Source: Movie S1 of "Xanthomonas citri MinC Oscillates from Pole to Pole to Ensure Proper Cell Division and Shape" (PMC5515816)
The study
The authors delete the gene minC, which encodes an inhibitor of the division protein FtsZ, in the citrus canker bacterium Xanthomonas citri subsp. citri. They examine cell shape, division sites, nucleoids and peptidoglycan synthesis, and put back a GFP-tagged MinC.

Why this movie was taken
To follow MinC in living cells. The strain is Xac ΔminC amy::gfp-minC, in which GFP-MinC, under an arabinose promoter at the amy locus, is the only copy of MinC. Green is GFP-MinC fluorescence; the grey image appears to be phase contrast. Single panel. The supplement says 10 frames over 50 s, sped up 15x and looped 9 times, so the same short sequence repeats; the main text instead gives 10 s intervals, so the exact spacing is unsure. No clock is printed. The scale bar is probably 1 µm, as in the matching figure. The growth medium is not stated for this movie.

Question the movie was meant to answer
Where is GFP-MinC within the cells, and does its distribution change over time, and if so how?

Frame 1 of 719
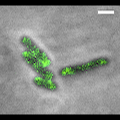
These *Xanthomonas citri* rods probably place their division site partly by keeping the inhibitor MinC away from midcell. FtsZ polymerises into the ring that organises septal wall synthesis, and MinC antagonises that assembly. In *E. coli*, MinC has no positional information of its own: it binds MinD, an ATPase that sits on the membrane in its ATP form, and MinE stimulates hydrolysis and releases MinD. Repeated release and rebinding sweeps MinCD from pole to pole, so its time-averaged level is lowest at midcell. In *Bacillus subtilis*, by contrast, MinCD is held more statically at the poles and septa [PMC3856364]. The movie asks how MinC behaves here, with GFP-MinC as the only copy.

At this moment GFP-MinC is unevenly spread and enriched toward cell ends. In the packed group, one cell carries by far the strongest patch at its inner pole, more than twice the signal at its other, outer pole. Its side-by-side neighbour has MinC at both ends and only slightly more at the end away from that patch, and the short cell beside them also carries it at both ends. The isolated rod, about 3 µm long if the bar is 1 µm, has MinC at both poles, more at the one facing the group, and less between them. The fine speckle is probably noise rather than MinC clusters. One frame cannot separate a stable polar pool from a snapshot of oscillation; a pole losing signal as the opposite one gains it would favour oscillation.

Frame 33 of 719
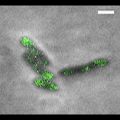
GFP-MinC is being relocated from pole to pole, as expected for oscillation and not for a stable polar anchor. In the packed group, the cell with the brightest patch holds it at the inner pole for the first half of the interval, then that pole empties as the opposite one fills. Its side-by-side neighbour switches in the reverse direction and earlier, so each cell probably runs its own cycle. The short cell concentrates MinC at its outer pole, then begins to regain it at the other end. The interval is probably about 20 s, or 40 s with 10 s spacing. Total signal falls by over a third, probably by bleaching, but bleaching cannot explain a pole gaining signal, and new synthesis would not empty the opposite one. MinE-driven release of MinD, carrying MinC with it, is the likely cause, though neither is visible here.

The isolated rod changes less: the pole facing the group dims strongly while the far pole nearly holds its level, so the balance shifts to the far pole. A small MinC focus appears near midcell, stays bright for about three recorded images, and has faded to a trace by the end. A focus that lasts only about 15 s is more likely part of the moving MinC than a stable mark at a division site.

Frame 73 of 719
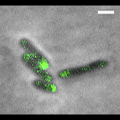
GFP-MinC swings back to complete a full cycle in the packed group, so this is an exchange that returns and not a one-way transfer. In the cell with the strongest patch, the MinC zone at the outer pole first lengthens along that half, then draws into a tight cap at the tip, then leaves as the inner pole fills, restoring the starting pattern. Its neighbour empties its lower pole, loads the opposite one and begins to return. The short cell fills one end and then the other, following the strongest-patch cell's switch by about one recorded step, while the neighbour moves MinC the opposite way. In *E. coli*, MinE eroding the MinD zone from its edge produces similar shrinkage; that is probably what happens here.

The isolated rod oscillates too: the last of its midcell focus disappears, MinC gathers at its far pole, leaves it, spreads along the opposite half, then condenses at that end.

The strongest-patch cell keeps MinC on its outer half for about 17 s, so a full cycle probably lasts about 35 s, or double with 10 s spacing. In *E. coli* the median MinD period is 46 s [PMC11613459]. Such alternation would keep average FtsZ inhibition lowest near midcell.

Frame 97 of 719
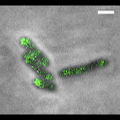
GFP-MinC does not begin a second cycle here: from frame 81 the recording plays backward through the images of the last interval, and frame 97 repeats frame 49 down to its speckle. The apparent refilling of the outer pole is therefore the earlier transfer in reverse, and the evidence remains one cycle, with each cell's return seen once.

Read in true order, these images show how the switch occurs. The short cell starts with MinC at its inner end, carries it at both ends, then concentrates it at the outer end, within probably 10 s (20 s with 10 s spacing). The strongest-patch cell loses most of its outer cap while MinC appears along its inner half up to midcell, then gathers at the inner tip, although the adjoining neighbour blurs which cell owns the middle signal. MinC present at both ends fits release into the cytoplasm and rebinding at the far membrane, probably with MinD, better than a cap sliding intact. The isolated rod empties its far pole as MinC covers the opposite half as far as midcell, and this zone then shrinks to the pole.

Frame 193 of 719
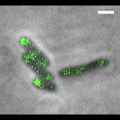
GFP-MinC does not complete new cycles here. The clip goes on running backward to frame 145, where it reaches the starting image, and then retraces itself exactly, even in its speckle, so it is played alternately backward and forward. Frames 145 to 193 repeat the order seen at the start, and frames 97 to 145 show those same events time-reversed. The evidence still comes from the one cycle up to frame 73.

In the forward half, the strongest-patch cell keeps MinC at its inner pole, then switches to a broad outer zone within probably 10 s (20 s with 10 s spacing), passing through a moment with MinC at both ends. That zone then contracts to a tight cap. Meanwhile its neighbour fills its lower pole, then shrinks that zone while signal returns at the other end. Long dwell, fast transfer and zone shrinkage fit MinE eroding a MinD-bound zone, though neither protein is labelled. The isolated rod's midcell focus is again transient, which argues against a stable division-site mark.

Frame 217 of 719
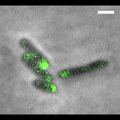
GFP-MinC completes its return to the inner pole of the strongest-patch cell. This is the same event that closed the cycle at frame 73, replayed forward, so it adds detail but no second cycle. MinC thins at the outer pole while a broad zone forms along the inner half, and only then contracts into a dense cap at the inner tip. The whole step probably takes 15 s, or 30 s with 10 s spacing. The cap brightens as the zone narrows, while the cell's total signal falls, so MinC is probably being concentrated there.

The short cell shows the handover clearly: MinC sits at both ends midway, then mostly at the second. The isolated rod spreads MinC over one half, then gathers it at that pole, leaving the opposite pole almost empty. Broad loading followed by contraction resembles *E. coli* MinD zones trimmed by MinE; the unseen MinD and MinE probably drive it here. The neighbour holds MinC at its upper end while its lower end regains some, although the strong cap beside it blurs its middle. Two touching cells with MinC moving in opposite directions suggest that the phase is set within each cell.

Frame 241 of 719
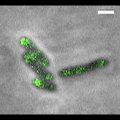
GFP-MinC makes no new switch here. The clip turns around near frame 217 and runs the last handover backward, so the apparent refilling of the outer pole is not a new event. The turns near frames 73, 145 and 217 are about 72 frames apart.

Read in true order, the strongest-patch cell loses most of its tight outer cap within about one recorded step (5 or 10 s). MinC then occupies a broad inner zone reaching toward midcell, which takes about two more steps to shrink into the polar cap. Fast release and slower contraction fit MinD rebinding along the membrane before MinE trims the zone, though both are unlabelled.

The short cell passes MinC between its ends about one step later: when the strongest-patch cell has already moved most of its MinC, the short cell still carries it at both ends. It trailed by a similar amount at the earlier switch, so the two keep nearly the same phase, perhaps by chance. The neighbour keeps MinC mainly at its upper end through this handover, so that pair differs in phase. The isolated rod's midcell signal belongs to a spreading zone that later gathers at one pole.

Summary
GFP-MinC moves between the poles of these *Xanthomonas citri* rods in under a minute. In *E. coli*, MinD carries MinC onto the membrane and MinE releases both, so average FtsZ inhibition is lowest at midcell; the same probably happens here, though neither protein is labelled. The film holds ten images covering about 45 s (90 s at 10 s spacing), played forward and backward: frames 73 and 217 are identical, as are 97 and 241. Forward order is assumed from the file and supported by the signal, which falls by over a third in the first 20 s and then levels off, as bleaching would.

In the strongest-patch cell, MinC stays at the inner pole for about 10 s, is at the outer tip by 20 s (frame 33), forms a tight cap there at 30 s (the image seen at frame 97), has mostly returned by 35 s and forms a dense inner cap at 45 s. The short cell follows the same switches about one recorded step later, while the side-by-side neighbour moves MinC the opposite way. The isolated rod redistributes more weakly. Each cell moves MinC across and back once. Half-cycles of about 16 to 23 s suggest periods of about 32 to 46 s (double at 10 s spacing), near the *E. coli* median of 46 s [PMC11613459].

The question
GFP-MinC is concentrated at cell poles, usually more at one than the other, and its distribution changes: one pole empties as the opposite one fills. The movie answers this clearly for the strongest-patch cell, which goes inner, outer, inner (frames 1, 33, 73), and for the short cell, which goes to its outer end, its inner end and back. The isolated rod, free of touching cells, also moves MinC from its near pole to its far pole and back. Averaged over the ten images, MinC near midcell is about half its level near the poles in the short cell and the isolated rod. Frames 217 and 241 are replays, not independent support. Bleaching or a fixed polar anchor cannot produce reciprocal exchange. Regular oscillation is only partly shown: one return per cell, an uncertain frame interval, and blurred boundaries in the packed group. Dependence on MinD and MinE, and the effect on FtsZ, are not tested.

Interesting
1. The shortest cell, about 1.5 µm if the bar is 1 µm, still moves MinC across and back, with its half-cycle about 16 s (32 s at 10 s spacing). In *E. coli*, irregular switching below about 2.7 µm was seen when Min proteins were overexpressed, and may be caused by that [PMC4446092]. The alternation here therefore need not mean a special *Xanthomonas* system; regularity is unknown. Test: record many cycles against cell length at several arabinose levels, with a membrane dye.

2. MinC leaves a tight cap quickly, reloads as a broad zone, then contracts over about two recorded steps. This could reflect MinE trimming a MinD zone. I am moderately sure of the sequence, less of the cause. Test: image at 1 s or faster with labelled MinD and MinE, and with MinE depleted.

3. The isolated rod, about 3.1 µm, has a dimmer signal and a focus near midcell that lasts about 15 s early in the recording. In *E. coli*, cells longer than about 3 µm can show MinD zones next to midcell before division [PMC4446092]. Approaching division, or a lower GFP-MinC level, could explain the pattern here. My confidence is low. Test: titrate arabinose, measure GFP per cell, and co-label FtsZ.

